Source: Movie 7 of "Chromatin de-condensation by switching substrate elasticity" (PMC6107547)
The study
The authors move human SW480 colorectal cancer cells back and forth between a soft polyelectrolyte film (about 20 kPa, called E20) and stiff glass, and examine survival, motility and chromatin organisation.

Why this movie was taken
It is part of the tests in which chromatin state is altered with drugs. The cells had been through two rounds of 24 h on E20, each followed by growth on glass, then were treated for 24 h with anacardic acid (ANA, 100 µM, a histone acetyltransferase inhibitor used to keep chromatin condensed) and seeded on E20 a third time with ANA present. Filming began after 24 h of culture on this film. Left: phase contrast plus the DNA dye Hoechst 33342 (H42). Right: Hoechst-stained nuclei in grey, with software-tracked nuclei and their paths in colour; each colour marks one tracked cell. One image every 15 min for 20 h; clock in h:min. Scale bar 100 µm. The treatment is identified from file order and text, as it is not labelled in the frames.

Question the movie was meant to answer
How do ANA-treated cells on the soft film behave over 20 h, in movement and in shape?

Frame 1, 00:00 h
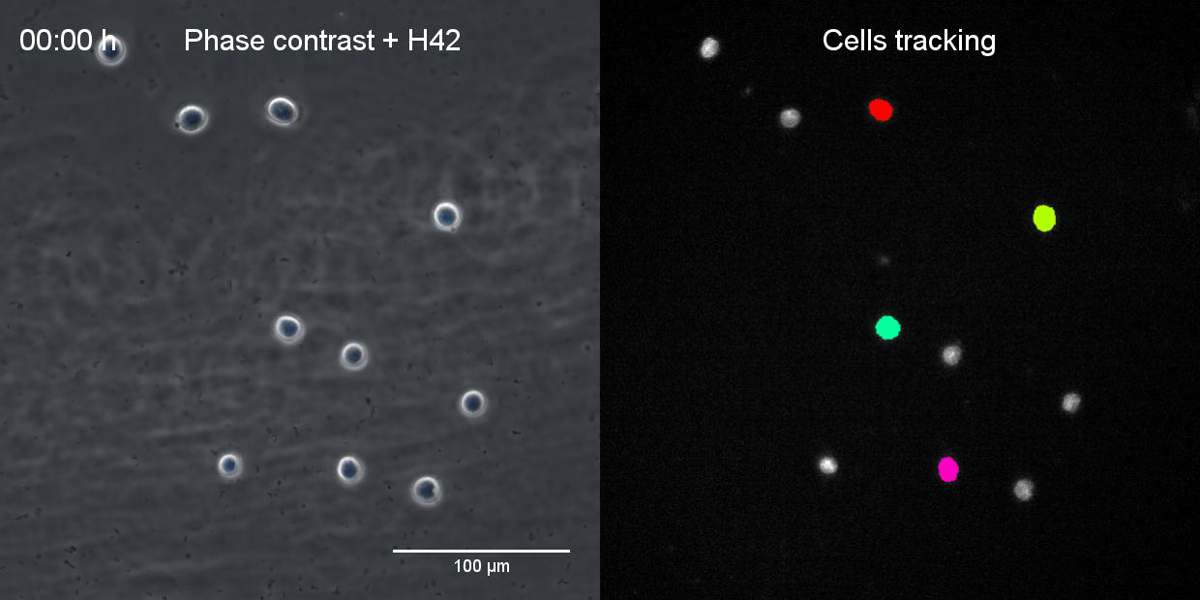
These SW480 colorectal cancer cells sit singly on a soft film after 24 h, and the ten visible have not spread. Each is a compact sphere about 15 µm across with its bright phase halo, with no lamellipodium and no neighbour contact. In adherent cells generally, integrins grip the substrate and actomyosin pulls on it; stiff supports let adhesions mature, so cells flatten and crawl. Earlier work with SW480 cells on the same kind of film argues that softness rather than surface chemistry limits them, because glass and film adsorb similar amounts of serum protein (PMC3805547).

Cytoskeletal tension also reaches the nucleus through the LINC complex and lamins, and can influence chromatin packing. Histone acetyltransferases loosen chromatin; anacardic acid inhibits them, which should favour condensation. The film therefore tests whether cells with drug-restrained acetylation, on their third soft exposure, stay round and still or spread and migrate.

Hoechst shows one small, roundish nucleus per cell, filling much of the cell body, with slightly mottled DNA and no obvious mitotic figure or fragmentation. Condensation cannot be judged without a control, and because Hoechst enters living cells, staining does not prove viability. Four nuclei are marked for tracking, but have no paths yet, so motility is still unknown.

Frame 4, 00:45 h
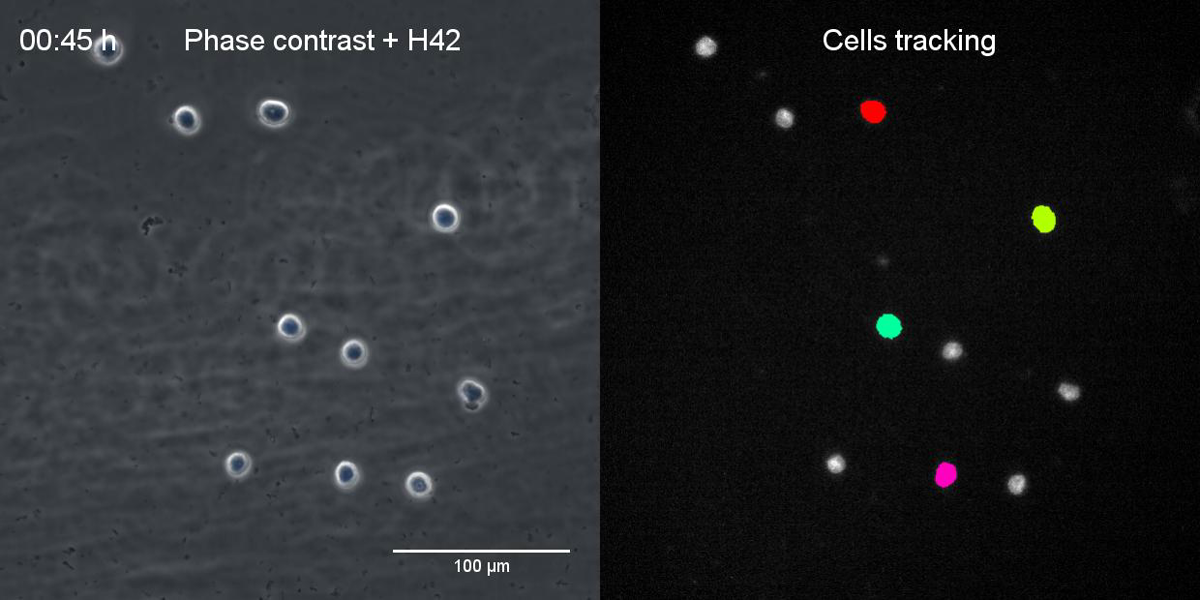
Most of these cells are wobbling in place rather than travelling, so they are probably gripping the film too weakly to turn cortical activity into persistent crawling. Over 45 minutes, nuclei shift by roughly 1–6 µm, less than a cell diameter. Neighbours move in different directions, and the shared background drift is only about 1 µm, so the larger shifts are the cells' own; three of the four tracked cells hardly move. The uppermost tracked cell stretches into an oval and edges one way by 15 minutes, reverses by 30 minutes, then becomes oval again, suggesting unstable polarity.

The right-hand untracked cell behaves differently: mostly in the last 15 minutes it moves several micrometres, its outline becomes irregular and its nucleus more oval. A dark knob sits on the side it has left, perhaps a bleb or retracting rear. Cortical actomyosin contraction could produce this, though early death-related blebbing is possible. No cell has spread or divided, so there is still no sign of sustained migration, and an anacardic acid effect cannot be separated from the film's.

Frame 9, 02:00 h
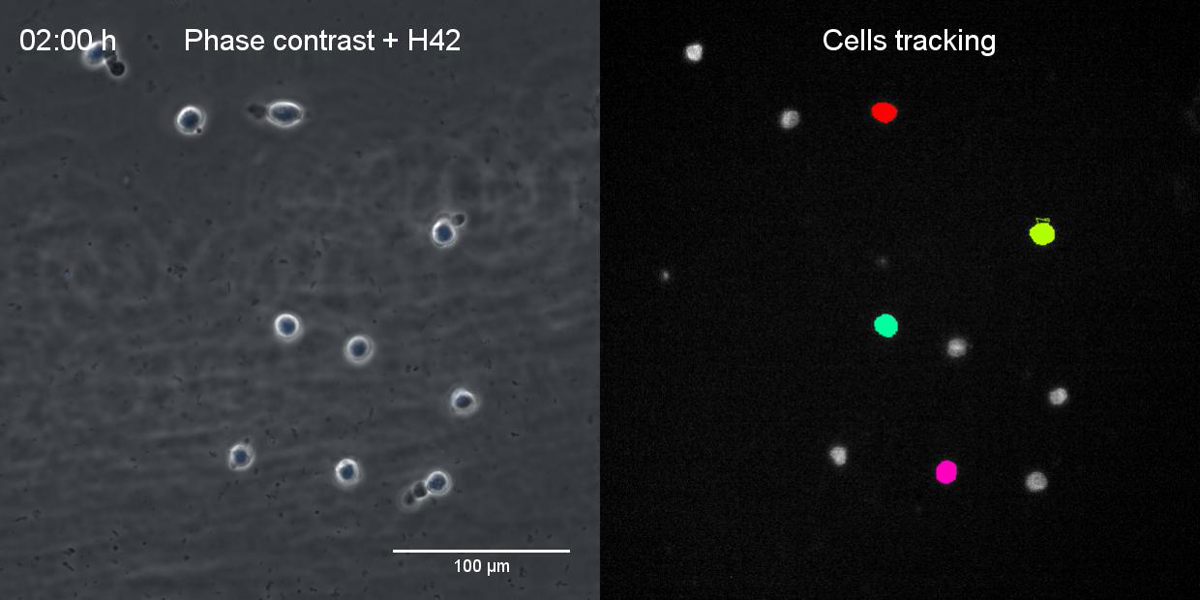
Several cells now push out large dark cytoplasmic knobs, probably blebs formed where contractile pressure detaches membrane from the actin cortex. At least four of the ten carry one by 02:00; the knobs contain no visible Hoechst-stained DNA, so they are unlikely to be nuclear fragments.

The cell farthest up and left has a knob on one side at 01:30 and on the other by 02:00, with its nucleus displaced oppositely each time, suggesting recoil of a poorly anchored body. The right-hand cell's knob also changes sides and then disappears as its nucleus shuttles back and forth, making my retracting-rear idea less likely than a bleb.

The lower-right untracked cell moves about 10 µm away from its knob, and the rightmost tracked cell shifts about 8 µm, mainly after 01:30. The uppermost tracked cell elongates into a spindle, while two tracked nuclei barely move. Early apoptosis can also cause blebbing, but no nucleus has visibly fragmented.

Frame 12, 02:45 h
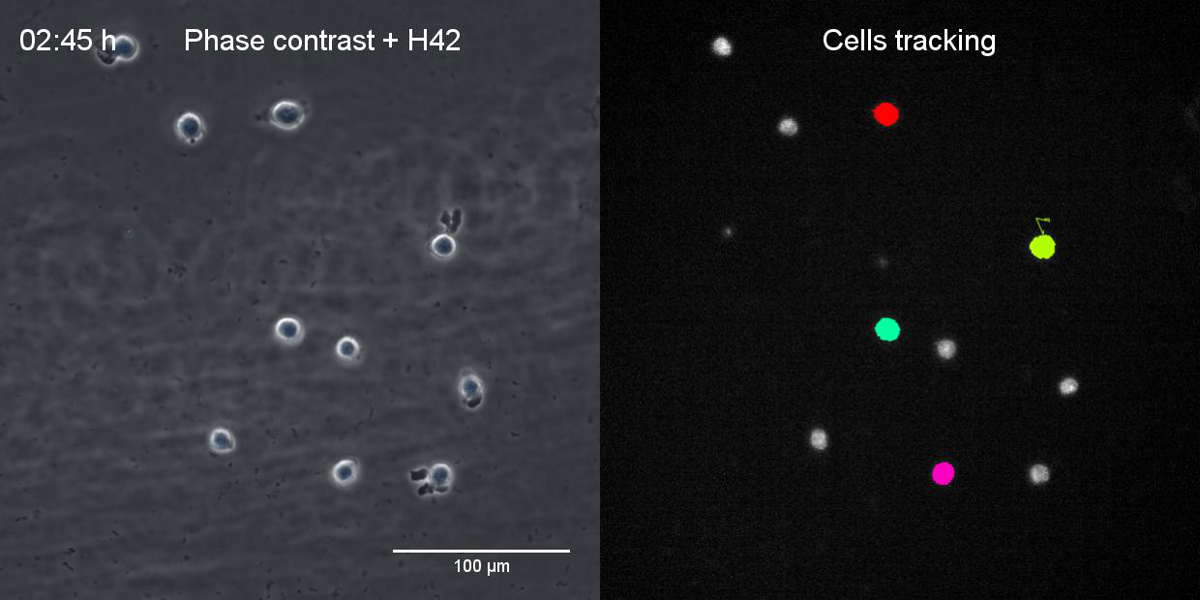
Large blebs are still being made and remade, and the rounded cells lurch away from them. The farthest upper-left cell's knob changes position in every image. By 02:45 it lies on the opposite side from 02:30, and the body has jumped about 12 µm toward where the knob had been. The right-hand cell makes a similar jump over the same 15 minutes, with a knob now below it. Shifts this large move the whole body, which fits weak anchorage. Blebs in other cells usually last only minutes, so successive images may show different ones.

In the rightmost tracked cell and the lower-right cell, the knobs become multilobed, perhaps because new blebs bud from old ones.

The lower-left untracked cell differs: it moves about 14 µm in one direction with no large knob, the first hint of persistent movement. The uppermost tracked cell shortens from its spindle without advancing, and the other two tracked nuclei move only about 2 µm. All nuclei remain whole, so apoptosis is neither shown nor excluded.

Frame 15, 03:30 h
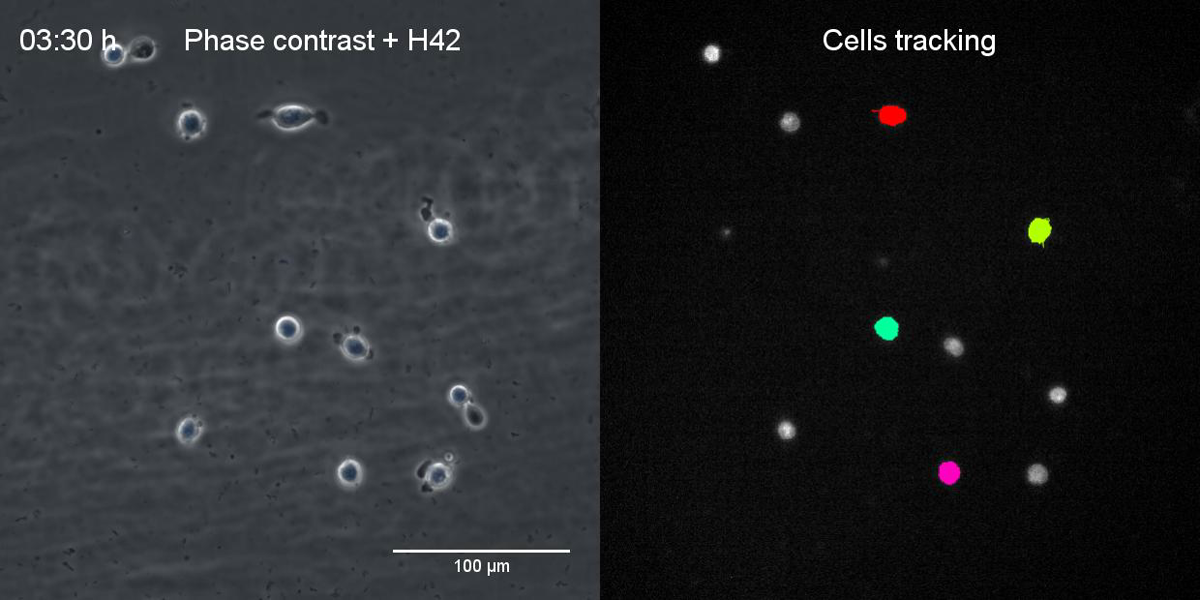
The cells keep blebbing and recoiling, and some blebs now hold a large share of the cell's volume. The right-hand untracked cell's bleb swings to a new side by 03:00. By 03:30 it nearly matches the body in size, while the nucleus stays in the other lobe, now rounder, smaller and brighter. The farthest upper-left cell is similar. Cytoplasm squeezed out by cortical contraction could leave the nucleus in a smaller lobe; focus, nuclear rotation or early apoptotic condensation could also change its look.

The rightmost tracked cell loses its large knob by 03:00 and springs about 10 µm toward that side, then is pushed about 5 µm back as a new one forms. That supports bleb-driven recoil, but the body returns by 03:30 with a knob still on that side, so recoil explains only part of its motion. The untracked cell beside the still, middle tracked cell begins blebbing by 03:15.

The uppermost tracked cell stretches into a spindle with processes at both ends. Its nucleus elongates but moves only about 3 µm, suggesting opposed pulling. The lower-left cell covers about 20 µm in similar steps, strengthening the case for persistent movement.

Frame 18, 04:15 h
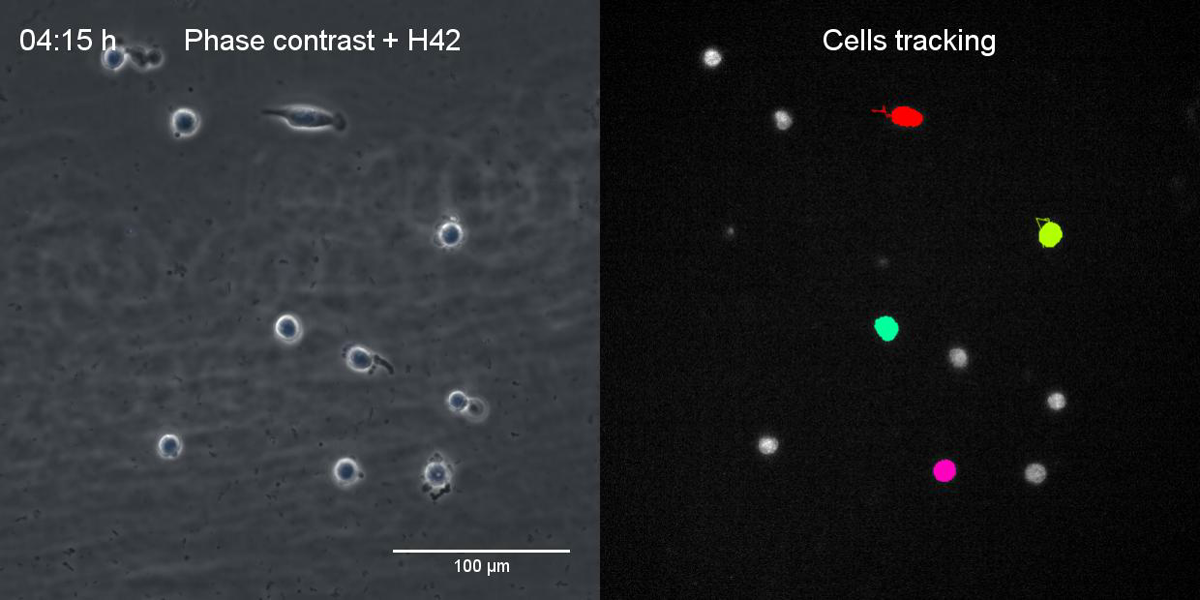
The uppermost tracked cell is now gaining adhesion and polarity, while most of its neighbours stay round and bleb. It lengthens to nearly 50 µm, loses much of its phase halo, as a flattening cell does, and changes from two similar processes to one broad end and one thin tail. Its nucleus advances about 8 µm toward the broad end in the first 30 minutes, then pauses. Probably one end's adhesions are winning the earlier tug-of-war, so this surface and drug do not prevent spreading.

The right-hand and farthest upper-left cells keep swinging large blebs around nuclei that shift only a few micrometres, so blebbing need not move the whole body. The cell beside the still, middle tracked one throws out a thin, irregular projection by 04:15.

The lower-left cell pauses, then moves about 13 µm while round, so its movement is intermittent. The nucleus of the round cell left of the spindle looks notched at 04:15; deformation and early fragmentation are both possible.

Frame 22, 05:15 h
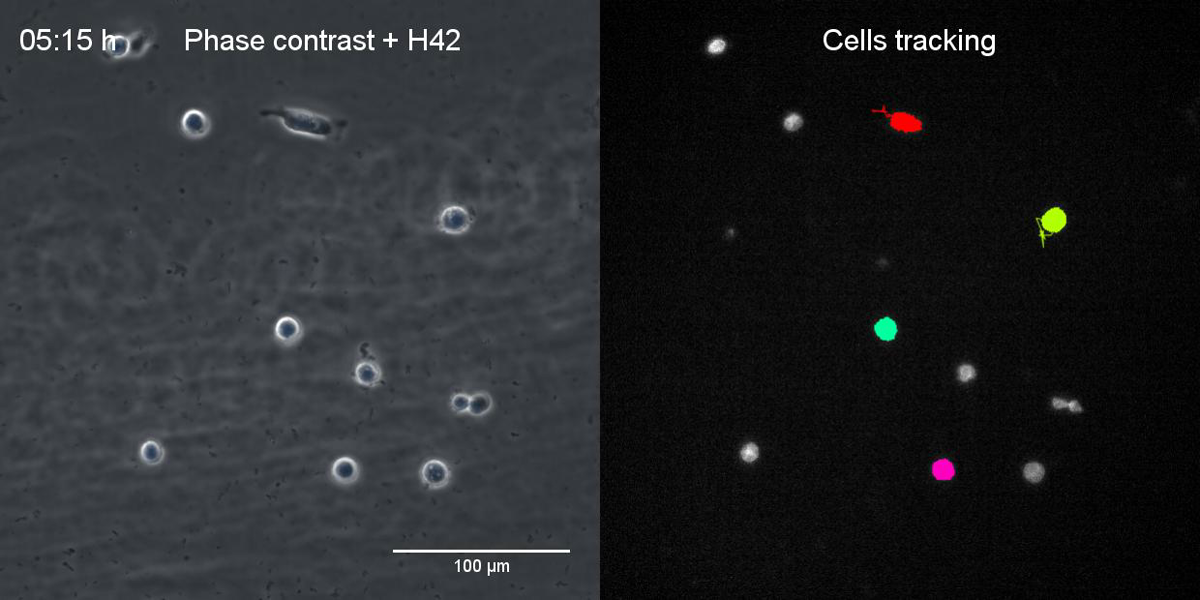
The right-hand untracked cell is now forcing its nucleus through the narrow neck into its large bleb. Hoechst stays in one lobe until 04:45, extends a small nub toward the neck at 05:00, and by 05:15 forms a dumbbell spanning both lobes, with over half of the signal already beyond the neck and the total little changed. Cortical contraction probably drives cytoplasm into the weaker lobe and carries the nucleus along, so its chromatin and lamina still yield under ANA. Ordinary division is unlikely, because the bleb existed long before the DNA entered and no condensed chromosomes preceded it; apoptotic nuclear break-up remains possible.

Elsewhere, blebbing proves reversible: the lower-right cell has largely resorbed its multilobed knobs by 05:15, so those knobs were not themselves terminal, although this does not show that the cell will live. The notched nucleus near the spindle has rounded up, favouring deformation.

The spindle stalls: it stays elongated, but its nucleus shifts only about 3 µm, so my idea that one end was winning is not borne out. The lower-left cell backtracks briefly, then moves on, a less steady course than I suggested.

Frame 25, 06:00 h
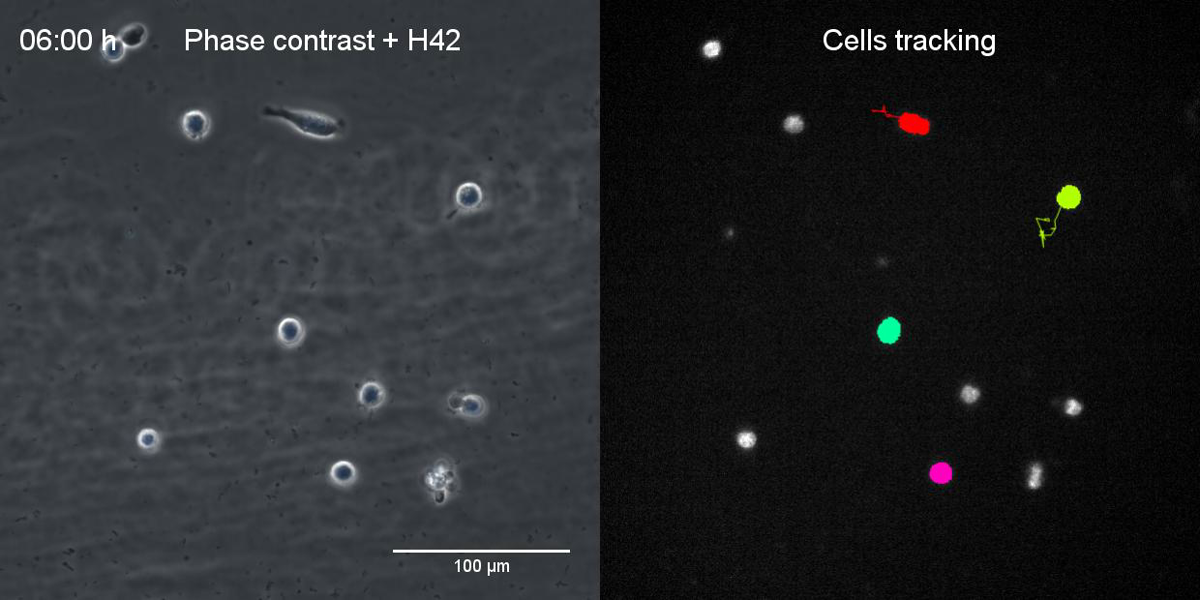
The lower-right untracked cell now appears to be dying by apoptosis, so its quiet, rounded spell was no sign of recovery. It stays round through 05:30, erupts into a cluster of blebs by 05:45, and by 06:00 is granular with a brighter nucleus split into lobes. Known apoptotic cells bleb this way when caspase-cleaved ROCK1 drives contraction (PMC8087448) while chromatin condenses and breaks up, though no caspase marker confirms it here.

The right-hand cell contrasts with it: its nucleus completes the passage into the bleb. The larger nuclear lobe lies beyond the neck by 05:30, and by 06:00 about nine-tenths of the Hoechst signal is there, with the total unchanged, while the original lobe is left small and almost empty of DNA. The bleb has become the cell body. That fits squeezing of an intact nucleus rather than division or break-up.

Motility also increases in places. The rightmost tracked cell travels about 16 µm in one general direction, ending with a thin trailing process. The cell beside the still one elongates, advances about 12 µm and rounds up again, perhaps through brief adhesion and release. The spindle's nucleus creeps only a few micrometres.

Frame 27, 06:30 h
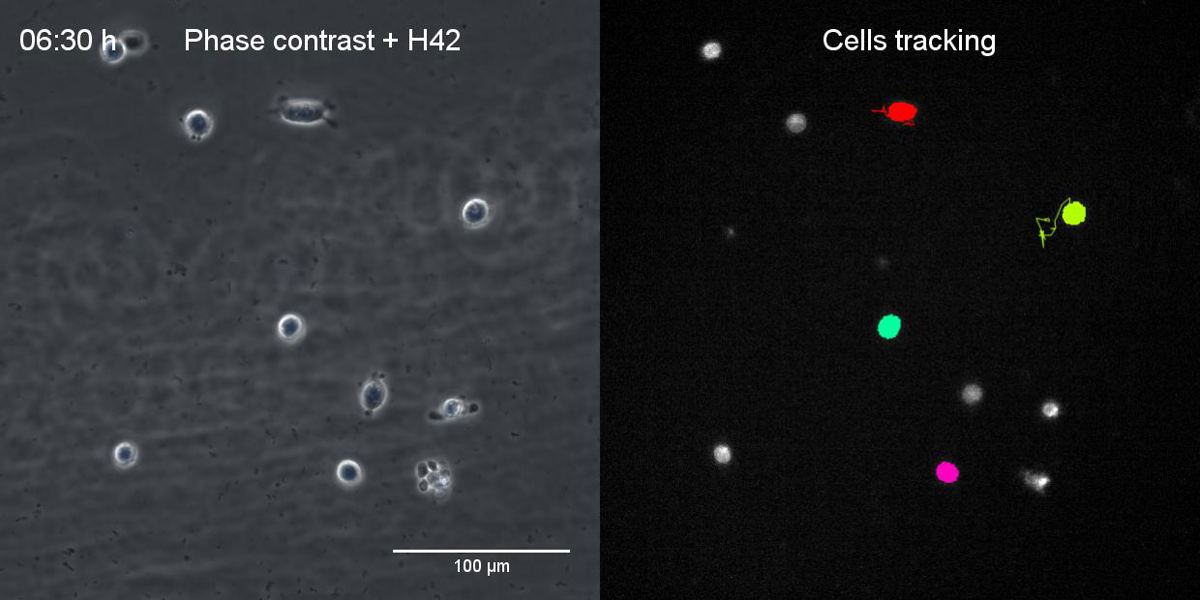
The lower-right cell is continuing apoptotic disassembly: separate blebs surround its shrinking core, and Hoechst changes from a lobed nucleus to irregular clumps and then a smear around a bright spot. This strengthens the case for death, although its pieces have not dispersed.

The right-hand cell draws in the remains of its emptied old lobe by 06:15, leaving a single rounded body with one nuclear mass, then pushes out two opposite blebs by 06:30. The nucleus has therefore come through the neck in one piece, but it now looks smaller and brighter, so early condensation must be considered alongside squeezing.

The spindle is losing its polarity. Its long tail shortens, its halo brightens and its nucleus backs up about 8 µm, probably because adhesions at the advancing end let go. The rightmost tracked cell likewise drops its thin process by 06:15 and reverses about 10 µm, perhaps by recoil. By contrast, the lower-left cell stays round and moves about 15 µm in one direction, while the cell beside the still one elongates without advancing.

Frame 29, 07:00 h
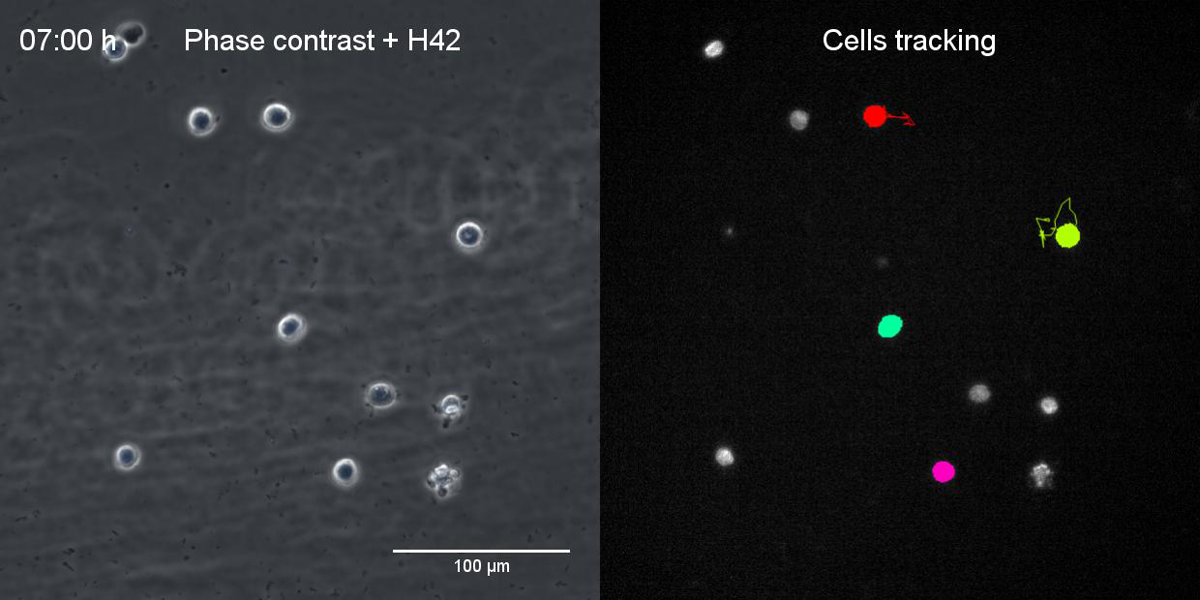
The uppermost tracked cell abandons its spread shape, showing that its grip on the film was strong enough to stretch it but not to last. At 06:45 it is still flat, with one long process and its nucleus near the opposite end; by 07:00 it is a bright-haloed sphere, displaced about 18 µm toward that process. Probably the opposite end detached and actomyosin tension pulled the body toward the side still attached, so this jump looks more like recoil than crawling.

The rightmost tracked cell, round and without a large bleb, moves about 13 µm, but its path curves back toward its start, while the lower-left cell pauses. Movement remains poorly directed.

The right-hand cell's two large blebs give way to a cluster of small, granular ones. Its nucleus is still one compact mass, so it may be entering apoptosis, but break-up is not shown. In the dying lower-right cell, Hoechst is now scattered in several spots, consistent with continuing nuclear fragmentation.

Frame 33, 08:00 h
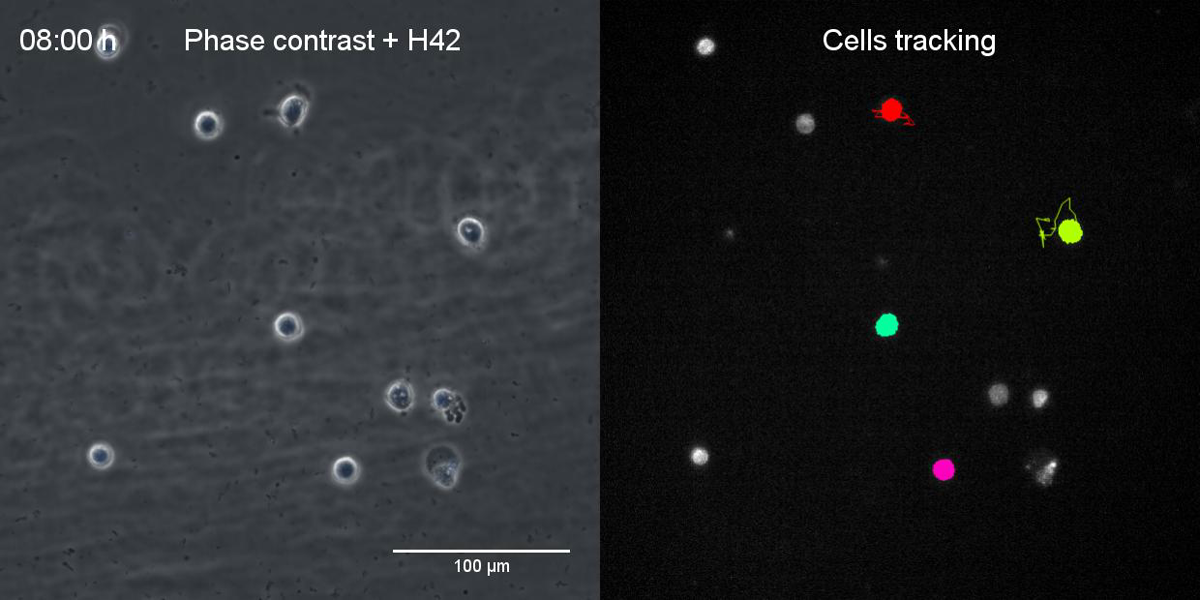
The lower-right dying cell is losing its integrity, probably passing from apoptosis into secondary necrosis. Its tight bleb cluster turns granular by 07:30, a pale bubble bulges from it by 07:45, and by 08:00 it is a swollen, low-contrast sac without its bright halo, holding scattered Hoechst fragments. With no phagocytes to clear apoptotic cells in culture, the membrane typically fails and water enters, though no permeability dye confirms this here.

The right-hand cell gathers dark blebs on one side around one compact, bright nucleus, so apoptosis is likelier but still unproven.

Living cells keep alternating between grip and release. The cell beside the still one spreads into an angular shape at 07:15, then rounds up by 07:30 as its nucleus jumps about 8 µm. The uppermost tracked cell puts out processes again by 08:00, its nucleus about 10 µm back along its path, so its rounding was not terminal. The lower-left cell stays round and travels about 15 µm after 07:30, while the other tracked cells make little net progress.

